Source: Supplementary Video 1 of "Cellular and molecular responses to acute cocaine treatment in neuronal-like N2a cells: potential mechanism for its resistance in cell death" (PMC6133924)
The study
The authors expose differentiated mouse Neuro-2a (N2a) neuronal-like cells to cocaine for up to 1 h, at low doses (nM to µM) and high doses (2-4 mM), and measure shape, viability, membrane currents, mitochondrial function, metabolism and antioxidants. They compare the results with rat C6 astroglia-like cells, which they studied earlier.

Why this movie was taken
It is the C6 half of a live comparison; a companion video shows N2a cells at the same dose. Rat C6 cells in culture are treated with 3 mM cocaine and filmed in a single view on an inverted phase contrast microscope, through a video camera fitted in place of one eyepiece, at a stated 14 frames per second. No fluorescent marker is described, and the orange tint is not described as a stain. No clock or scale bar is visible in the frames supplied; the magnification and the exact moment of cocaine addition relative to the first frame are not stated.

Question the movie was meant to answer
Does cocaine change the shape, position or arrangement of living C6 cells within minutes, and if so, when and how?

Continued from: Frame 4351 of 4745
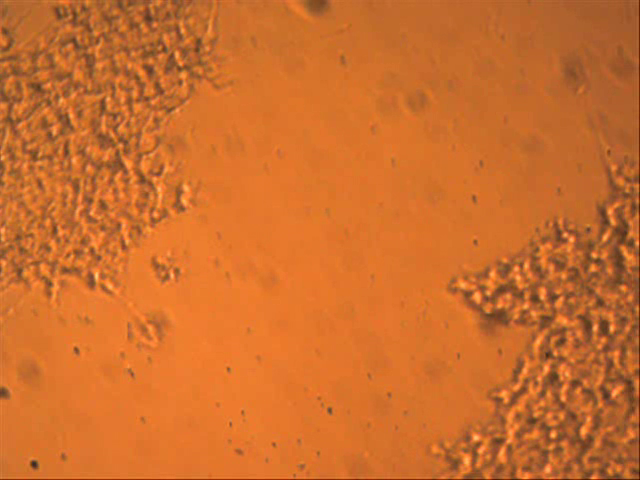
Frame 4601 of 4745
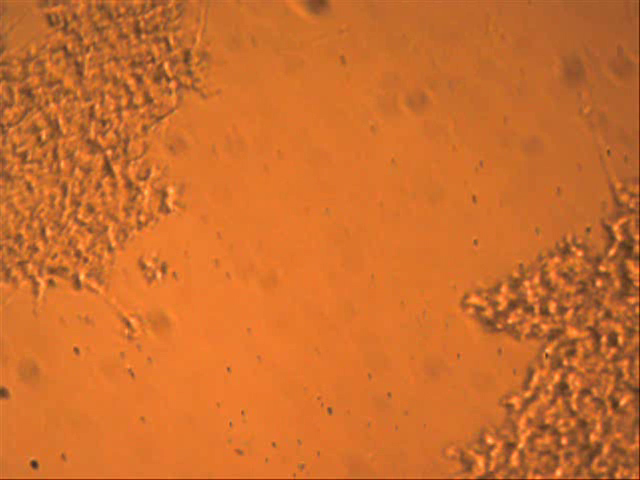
Both C6 sheets keep drawing in over about 18 s. The left sheet holds its pace, but the right continues to slow and now retreats at about half the speed it had just after the sheets parted. In the left sheet, the far upper-left cells slide at roughly two-thirds to three-quarters of the speed of the free margin, so the interior hold is much weakened but still lags, and any firm anchor probably lies outside the view. The sheet still converges: its upper tip dips while the trailing spindle cell's outer end rises, shortening that cell by several percent as its hooked end becomes more compact.

The right sheet again compacts along its free side by about 6%, because the upper margin and spur descend while the lower-left corner slides sideways. The spur moves almost as a block, and the bead on the upper process comes down somewhat farther than the margin, so that process is shortening as it is hauled along. Gradual slowing fits either actomyosin contraction meeting more resistance as the sheet compacts or a slow, adhesion-limited recoil running down. Widespread bursting is still absent; shrinkage may contribute, and cocaine's role remains unproven.

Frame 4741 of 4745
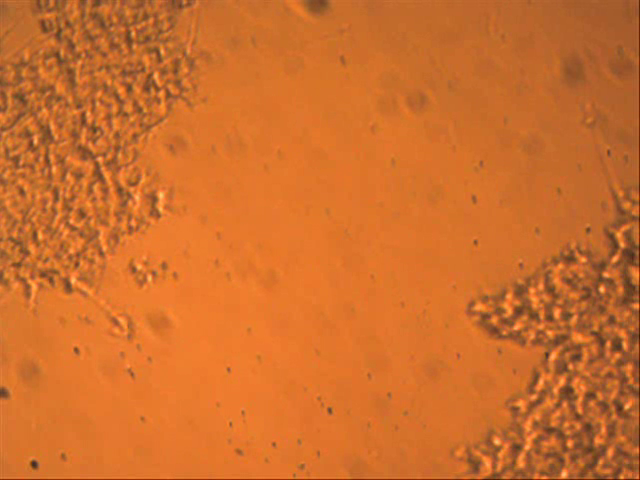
Both C6 sheets are still drawing in when the movie ends, with no plateau, and the left sheet surges. About 2 s into this last 10 s its speed jumps by more than half and stays raised, with upper-left cells and free margin speeding up together, so it slides almost as a unit. The right sheet keeps its pace, which excludes stage movement. A sudden, shared gain in speed suggests that an attachment holding the left sheet, probably outside the view, gave way. The sheet's upper tip dips and the trailing spindle cell shortens slightly, so it still converges. In the right sheet, the spur and upper margin descend while the lower-left corner only slips sideways, which keeps compacting its free side.

Over nearly six minutes, a spread layer has split into shrinking, cohesive sheets without widespread bursting. Actomyosin tension outpulling failing adhesions remains the simplest explanation; shrinkage or slow recoil may contribute. Cocaine is a plausible trigger, but without its addition time or an untreated control, this movie cannot prove it.

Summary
C6 glioma cells spread by balancing actomyosin tension against integrin adhesion to the dish, while attachments to neighbours share the load. At first the layer is crowded, with long processes in streams; large displacements in the first 3 s are stage movement, and small shared jolts follow at about 6-12 s. Slow separation has begun by 46 s (frame 641), when forked cells and the neighbouring stream are about 7% farther apart. Spaces are visible by 89 s (1241), and by 131 s (1841) several expose bare dish. These merge by 164 s (2301), leaving sheets joined by cords and fringed with probable retraction fibres. The last bridge becomes untraceable by 215 s (3011). Each sheet then draws toward its own side until 339 s (4741), the right one slowing to about half its peak speed. The left sheet turns sideways at about 250-255 s and speeds up at about 331 s, as if outside attachments failed. Bare dish grows from about 1% to 56% of the view. Many spindle cells become compact and closely packed, while some long processes persist. Widespread bursting is not evident. Tension outpulling failing adhesions is the simplest explanation; shrinkage, elastic recoil or local drag may contribute.

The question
The movie answers this partly. C6 shape, position and arrangement clearly change within minutes: slight separation at frame 641, local gaps at 1241, open at 1841, divided by 3011 and still retracting at 4741. Cells change mainly as cohesive sheets, losing spread area and packing together, rather than rounding up singly or bursting. Opposite movements of the two sheets rule out stage movement. Whether cocaine causes this is not shown: the moment of addition is unknown and no untreated C6 control is included. In the companion film of N2a cells at the same dose, cells keep their places and no such gaps open, so filming alone need not cause retraction, but a different cell line is not a control. Earlier work on fixed C6 cells after 1 h at 2-4 mM cocaine reported wider intercellular gaps, vacuoles, less F-actin staining and lower viability (PMC4305286), which agrees with the gaps here; vacuoles and viability cannot be judged in this film.

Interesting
First, cohesion outlasts grip on the dish (frames 1841-4741). Cell junctions may survive, or a shared matrix may peel off with the cells. Confidence in the cohesion is high, in its basis low. Image cadherins, paxillin and fibronectin live, and disrupt each separately.

Second, the sheets compact rather than simply drift: the right sheet's free side loses about a third of its length between 3171 and 4741, while its retreat slows. Active contraction meeting resistance and slow recoil both fit. In other cultured cells, partial loss of adhesion triggers actomyosin remodelling that promotes further detachment (PMC10165398); the lower F-actin seen after an hour of cocaine leaves open how long contraction could last. Confidence in the compaction is high, in its cause low. Add blebbistatin or a ROCK inhibitor, cut sheets by laser to measure recoil, and image calcium and ATP; include untreated, vehicle and osmotic controls.

Third, the left sheet changes motion in steps, at about frames 3490-3560 and 4630, while the right sheet does not. This suggests sudden failure of discrete anchors rather than uniform weakening. Confidence in the steps is high, in the anchors moderate to low, because they would lie outside the view. Film a wider field with labelled adhesions.

